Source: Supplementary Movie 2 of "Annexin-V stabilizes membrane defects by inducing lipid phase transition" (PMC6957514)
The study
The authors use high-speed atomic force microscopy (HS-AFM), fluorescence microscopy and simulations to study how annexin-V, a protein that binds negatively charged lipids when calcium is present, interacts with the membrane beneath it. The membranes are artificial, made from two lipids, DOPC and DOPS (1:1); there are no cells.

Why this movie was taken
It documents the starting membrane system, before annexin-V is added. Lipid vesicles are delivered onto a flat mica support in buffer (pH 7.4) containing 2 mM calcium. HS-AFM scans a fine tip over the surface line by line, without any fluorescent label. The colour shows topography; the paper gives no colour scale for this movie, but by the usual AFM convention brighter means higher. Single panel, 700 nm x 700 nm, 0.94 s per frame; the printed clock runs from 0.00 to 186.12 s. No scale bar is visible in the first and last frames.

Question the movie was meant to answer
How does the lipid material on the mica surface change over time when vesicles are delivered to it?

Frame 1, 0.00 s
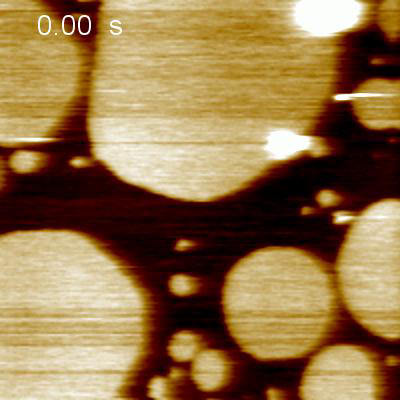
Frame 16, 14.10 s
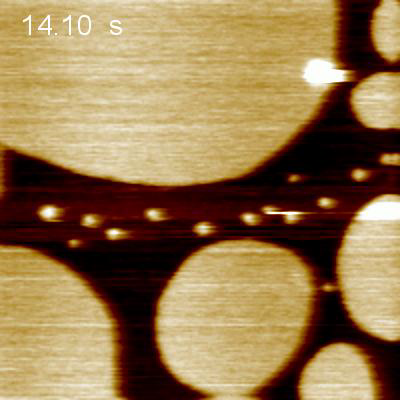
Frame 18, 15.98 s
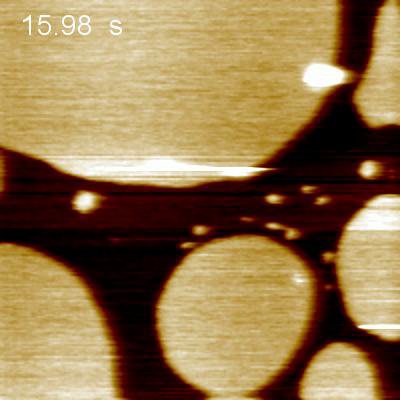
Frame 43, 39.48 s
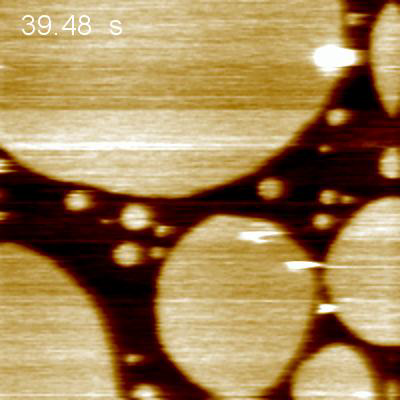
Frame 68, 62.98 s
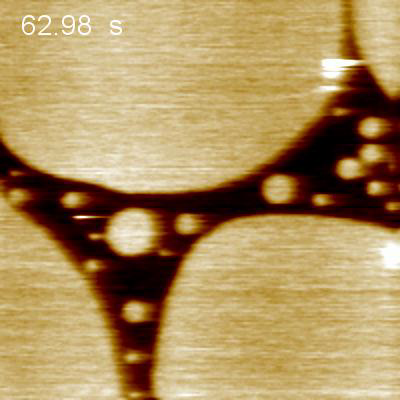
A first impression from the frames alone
Tall material stays on the rim of the central disc for over half a minute before fusion occurs at that gap. Seen: small tall marks lie on or beside the disc's right and upper-right rim in sampled frames from 10.34 to 47.00 s, changing position and number between frames, including a column of streaks at 26.32 s. They often lie inside the disc outline, on top of the bilayer. The disc joins its neighbour across this gap at 50.76 s, and the marks are absent there at 52.64 s. Inference: a small vesicle or lipid aggregate bound near the edge may move along the rim and finally bridge the gap or supply lipid. This differs from the later preference of tall particles for channels.

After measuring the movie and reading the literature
Loose material gathers at membrane discs' right rims
Tall, loose material on a lipid disc keeps turning up at its right-hand rim, probably because the scanning tip pushes it there; it leaves the old rim when the disc joins its right-hand neighbour, and there is little sign that it caused the joining.

The deciding test, comparing forward and backward scans, cannot be run on this file, so the cause proposed here is an inference.

The first reader saw tall marks on the right rim of a lipid disc before it joined its right-hand neighbour, and proposed a bound vesicle or aggregate that might bridge the gap. The marks are there: 42 of 47 strong marks in frames 7-53 lie in the rightmost fifth of this disc and none in its left 60%, typically 26 nm inside the rim. They are not continuous (29 of 46 frames, sparse in frames 19-28) and they jump along the rim. The unsampled frames matter most: a mark stands beside the gap in frame 54, marks lie past the old rim in frame 55, when the discs have joined, and all are gone in frame 56.

The side is the clue. A right bias appears on four patches in three movies. In Movie 4 early annexin is at the right (102 of 103 bright pixels in frame 60), and in Movie 5 leftover annexin in one enclosed patch is right-biased in 71 of 71 later frames. The large top disc in this movie carries a blob at its right rim that is likewise gone as the gap beside it closes. The simplest reading is that the tip pushes loose material along the scan line until the rim stops it. Published work documents scan-direction tails and lateral tip forces.

Several measurements go the other way. Movie 4's sparsest frames (50, 52, 56) have a few bright pixels at the left only; Movie 5 frames 176-190 have a central lattice remnant and 3 of 15 lack right bias; Movie 5's other annexin patch shrinks toward the lower left; the top blob barely moves for long periods; and imaging force was kept low. An edge artefact without material is unlikely because the lower-left disc's right rim is almost clean. A double-tip ghost is not supported (1 of 45 marks, control 15 of 315).

The fusion-trigger idea has little support. Two of the four joinings examined had tall material nearby and two did not. Marks were present on and off for about 40 s while the gap narrowed from about 20 to 8 pixels, and the last lay 32-42 nm from its narrowest measured point. A weak role cannot be excluded.

The paper boxes this joining in Fig. 3a, streaks visible but unremarked in the passages read. Reversed scanning would decide: swept material should change sides. I score it low: real material, in a position probably set by the instrument.

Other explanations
1. Bound particle bridges the gap or supplies lipid (about 0.12). For: a mark stands beside the gap one frame before joining; the top-disc joining also had a blob within view, so 2 of 4 joinings examined had tall material nearby. Against: the other 2 of 4 (5.64-6.58 s; Movie 3) had no blob at the gap; marks were present on and off for about 40 s without joining; the gap narrowed steadily; marks lay 32-42 nm, and the top blob about 50 px, from the narrowest or closing point. Four events cannot exclude a weak promoting role.
2. Feedback artefact of the falling edge with no material (about 0.1). For: right rims; one scan direction. Against: the lower-left disc's right rim has strong marks in only 2 frames, marks are intermittent and multi-line, and they cross the old rim in frame 55. Single-line streaks of about 60 px starting at the left rim (f20, 25, 27, 28) may be a separate tip effect.
3. Intrinsic rim affinity, or an asymmetric neighbour or flow effect (about 0.11). A pure edge affinity should populate all rims, and no strong mark lies in the left 60% of the disc; an effect specific to this side cannot be excluded without a reversed scan, but the same side in Movies 4 and 5 speaks against it.
4. Double-tip ghost of something taller to the right (about 0.02). Tested: a tall feature 22-75 px to the right accompanies 1 of 45 marks, against 15 of 315 control frames at the same places. Not supported.

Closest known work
Nearest opened: PMC7496922 (passages), HS-AFM tip effects on streptavidin-biotin: tails along the fast-scan direction (parachuting) and lateral tip forces removing proteins at gentle set-points. Same: the tip disturbs bound objects along the scan axis. Differs: detachment on DNA origami. Left as new: only the particular setting, one-sided accumulation at fluid patch rims and clearance on fusion.
PMC10077026 (opened, passages): trace and retrace differ in feedback error and torque. Same: directional tip effect. Differs: no membrane patch in the passages read.
PMC6255864 (opened, passages): annexin-V on DOPC/DOPS by HS-AFM, no apparent perturbation of the lattice after a fixed-tip measurement. Differs: not raster sweeping at patch rims.
PMC3045926 (not opened, abstract): nanoparticles pushed by an AFM tip follow the scan raster. Same: directed pushing. Differs: rigid particles, deliberate manipulation.

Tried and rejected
First detector (row median only) flagged left-side tilt; replaced by a robust surface fit. Automatic outline of the Movie 5 ring failed; hand-drawn polygon used, with a different baseline (20th percentile rather than median) for frames 176-205. The first Movie 5 count covered only frames 206-249; extending it brought in 3 frames without right bias. Double-tip ghost tested and not supported. Gap widths in f43-47 and f53-54 set aside because tails bridge the gap. Slow-scan direction not established.

